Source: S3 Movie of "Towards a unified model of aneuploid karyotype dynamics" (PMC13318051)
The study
The authors use diploid budding yeast (Saccharomyces cerevisiae) to measure how often each chromosome is lost and regained, what this costs in fitness, and how chromosomes behave in mitosis when one centromere is conditionally disrupted.

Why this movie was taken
It belongs to a live-imaging set following chromosome 4 through mitosis. One chromosome 4 homolog carries the GAL1 promoter beside its centromere (URA3-GAL1p-CEN4); galactose, used here, switches the promoter on, and transcription disrupts kinetochore assembly there. A tetO array next to that centromere is bound by TetR-GFP, so the duplicated locus can appear as one or two spots. Tub1-mRuby2 (alpha tubulin) marks the spindle. Three views sit side by side; from their appearance, left is tubulin (white), middle TetR (cyan), right the merge (colours not stated in the text). Frames are maximum projections of z-stacks (0.5 µm steps). Stacks were acquired every 3 min, but no clock or scale bar is printed, and whether the 5 frames are consecutive is not stated. Cell outlines are not shown.

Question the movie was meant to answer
Where do the tetO-marked loci lie relative to the spindle as the cell goes through mitosis, and how do they move?

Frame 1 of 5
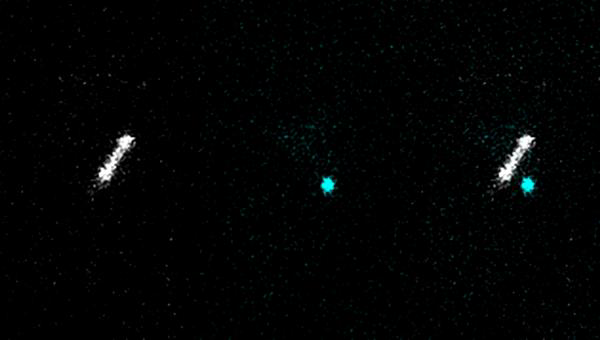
This budding yeast cell is building the machine that sorts its chromosomes, and one chromosome 4 homolog appears not to be properly held by it. Yeast mitosis is closed: microtubules grow from two spindle pole bodies embedded in the intact nuclear envelope. Normally, each centromere's kinetochore binds about one microtubule. Sister kinetochores attach to opposite poles, and cohesin resists the pull until anaphase, so centromere-proximal DNA lies close to the spindle axis and sister loci often part briefly under tension. Here, galactose-driven transcription through CEN4 should disrupt kinetochore assembly on the tagged homolog, testing whether its sisters can still be captured and separated.

Tub1-mRuby2 shows a short, straight bipolar spindle, brighter toward its ends, where kinetochore microtubules typically add to the pole-to-pole bundle. This fits a cell before anaphase elongation, probably in metaphase, though without a scale bar its length cannot settle the stage. TetR-GFP marks one compact focus beside the spindle, nearer one pole but clearly off the axis; projection can hide such an offset but not create it. The sisters are probably replicated and still cohesed, though unresolved. The position suggests weak or absent attachment, but a single time point cannot exclude a lateral or one-pole attachment.

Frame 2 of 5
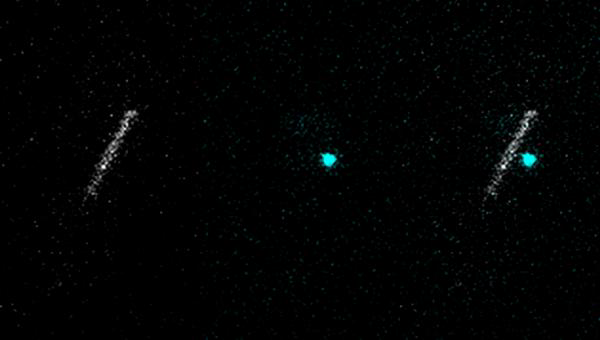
The spindle has entered anaphase, but the tagged chromosome 4 sisters are not parting with it. The Tub1-mRuby2 spindle is now nearly twice as long, thinner and dimmer, and its bright ends have faded. This fits kinetochore microtubules shortening while motors slide the interpolar microtubules apart, although bleaching may add to the dimming. It also supports the earlier pre-anaphase reading of frame 1.

Elongation this large implies that APC/C-Cdc20 has probably triggered separase to cleave cohesin. Correctly attached sisters should now be moving to opposite poles, yet TetR-GFP still marks a single focus, off the axis and now beside mid-spindle. The locus itself has shifted, as well as the pole receding from it, so it is mobile but not following either pole. Weak or missing kinetochores best explain this: sisters may be free but unpulled, or still held by residual cohesion or DNA entanglement. If so, the defective centromere probably signals too weakly to sustain a checkpoint arrest. Delayed capture remains possible.

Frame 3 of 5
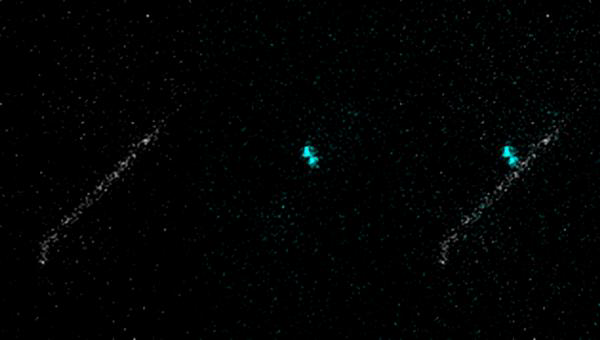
The spindle is now in late anaphase, and the tagged chromosome 4 sisters have come apart without being pulled to opposite poles. The Tub1-mRuby2 signal has roughly doubled in length again into a thin bundle, as expected when motors slide interpolar microtubules apart. One end is bent: either the spindle pole is pushing into the mother or bud cortex, or the bent piece is a cytoplasmic microtubule beyond the pole, in which case the spindle itself has grown somewhat less.

TetR-GFP now resolves into two touching foci, together about as bright as the earlier single focus. This supports a replicated locus and makes persistent tight cohesion there less likely, although motion during the z-stack could mimic a small split. They lie across the spindle axis rather than along it, their gap is only about a twentieth of spindle length, and both sit about a third of the way from one pole. The pair has also switched to the other side of the spindle, probably because both the spindle and the loosely held chromatin moved. One focus lies close to the microtubules, so lateral capture is possible. Weak attachment, perhaps with linkage along the arms, still fits best; both sisters could end up in one cell.

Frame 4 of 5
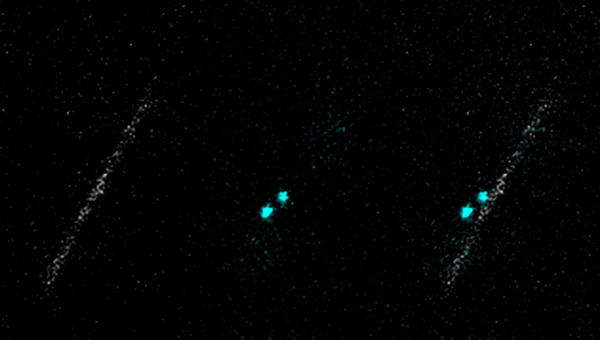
Late anaphase continues with both tagged chromosome 4 sisters lagging near mid-spindle. The spindle has gained only a little length, its bent end is no longer seen, and Tub1-mRuby2 is now densest near the centre, as expected where interpolar microtubules overlap.

TetR-GFP now marks two cleanly separated foci, making z-stack motion an unlikely cause of the earlier split. Their gap has about doubled, to roughly a tenth of spindle length, and now runs nearly along the axis. This could be the start of poleward separation through late or partial attachment. Yet both foci have moved the same way, from one spindle half into the other, where one lies just past the middle and the other almost two-thirds of the way along. Loose chromatin carried together, or pulled toward one pole, therefore fits at least as well. One lies against the microtubules, the other farther off.

Faint TetR-GFP haze near each pole is probably unbound protein in the two nuclear lobes, placing the sisters between them, perhaps at the bridge. Their final partition remains undecided.

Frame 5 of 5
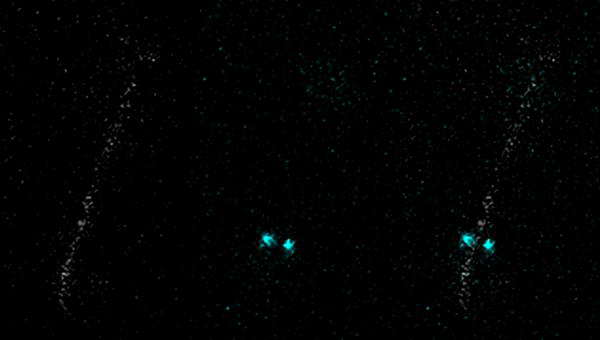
Both tagged chromosome 4 sisters have moved deeper into the same spindle half, so this division is on course for missegregation. The TetR-GFP foci now lie about a quarter of the spindle length from one pole, having been just past the middle, and are closer to that pole in absolute distance too. Their gap is essentially unchanged but has turned across the axis, with one focus on each side of the spindle, so the axial separation in frame 4 was not the start of opposite-pole segregation.

The spindle has gained roughly another fifth in length. Tub1-mRuby2 is also fainter and patchier, from bleaching, microtubule loss or both, and near the centre, where it was densest, it is now sparse. The overlap may be thinning ahead of disassembly, but the bundle is not clearly broken.

Late capture by one pole, or passive carriage with the nuclear lobe or linked chromatin, could explain the shared movement. Slow, late poleward motion is known for centromeres inactivated this way (PMC4851351). If division completes this way, one daughter would gain a chromosome 4 copy (2n+1) and the other lose one (2n−1). Cytokinesis is not shown, and a sister could still cross late, so that outcome remains an inference.

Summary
Budding yeast separates sister chromatids inside an intact nucleus. Kinetochores tie sisters to opposite poles, cohesin resists the pull until separase cuts it, and motors then slide interpolar microtubules apart. Here transcription through CEN4 should weaken the kinetochores of one homolog. If the frames are consecutive, they span 12 min, starting from an arbitrary zero.

At 0 min the cell has a short, probably metaphase spindle, with one TetR-GFP focus off its axis. At about 3 min the spindle has nearly doubled, so anaphase has begun, yet the focus is still single. By 6 min the spindle has roughly doubled again, and two touching foci show that the locus is replicated and parting. At 9 min the sisters are distinct but together just past mid-spindle. By 12 min the spindle is about five times its first length, sparse near its centre, and both sisters lie well into one half. This growth agrees with known lengths of 1.2–2.0 µm in metaphase and 7–10 µm in anaphase (PMC4851351). Spindle elongation thus proceeded without bipolar segregation of this locus. Cytokinesis is not shown.

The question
The movie answers it partly. The locus starts beside the spindle, level with one pole (frame 1), then lies off mid-spindle (frame 2). The sisters appear as a touching pair about a third of the way from the other pole (frame 3), pass the middle together (frame 4) and end about a quarter of the spindle length from the first pole, one on each side of the axis (frame 5). They move as a pair, and their gap stays near a tenth of spindle length or less.

Frames 3–5 show this clearly for one cell. In the companion glucose cell (S1), the sisters are already near opposite spindle ends soon after elongation begins; in another galactose cell (S2) they also stay together in one half. This supports CEN4 transcription as the cause, but these are single cells and the untagged homolog is unmarked. Attachment type, mother or bud destination and final partition stay unresolved. In related GAL-CEN3 cells, unsegregated foci mostly stay in the mother, often near the neck (PMC4851351).

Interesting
1. Both sisters approach the same pole from frame 3 to frame 5 even as the spindle lengthens, so they are not merely left behind. Late capture by that pole, seen as slow poleward motion in GAL-CEN3 cells (PMC4851351), or recoil of stretched chromatin could explain this. Confidence is high for the direction of movement and low for the cause. Image faster with labelled kinetochore and pole proteins.

2. The sister gap barely changes between frames 4 and 5 while its direction turns, suggesting two loosely linked loci, perhaps by arm catenation or residual cohesin. Confidence is low, since projection hides depth. The pairing need not last: in a companion galactose cell with labelled histone (S5), a chromatin bridge persisted and one sister crossed to the other nuclear mass late. Measure gaps in 3D, label an arm locus and cleave cohesin artificially or alter topoisomerase II activity.

3. Anaphase elongation continues although this locus lacks evident bipolar attachment, so the defective centromere may not sustain checkpoint signalling. Confidence is moderate that no arrest holds at this stage, but an earlier delay could have preceded the movie. Time metaphase from spindle formation with and without galactose, in MAD2 and mad2Δ cells, with a securin reporter.

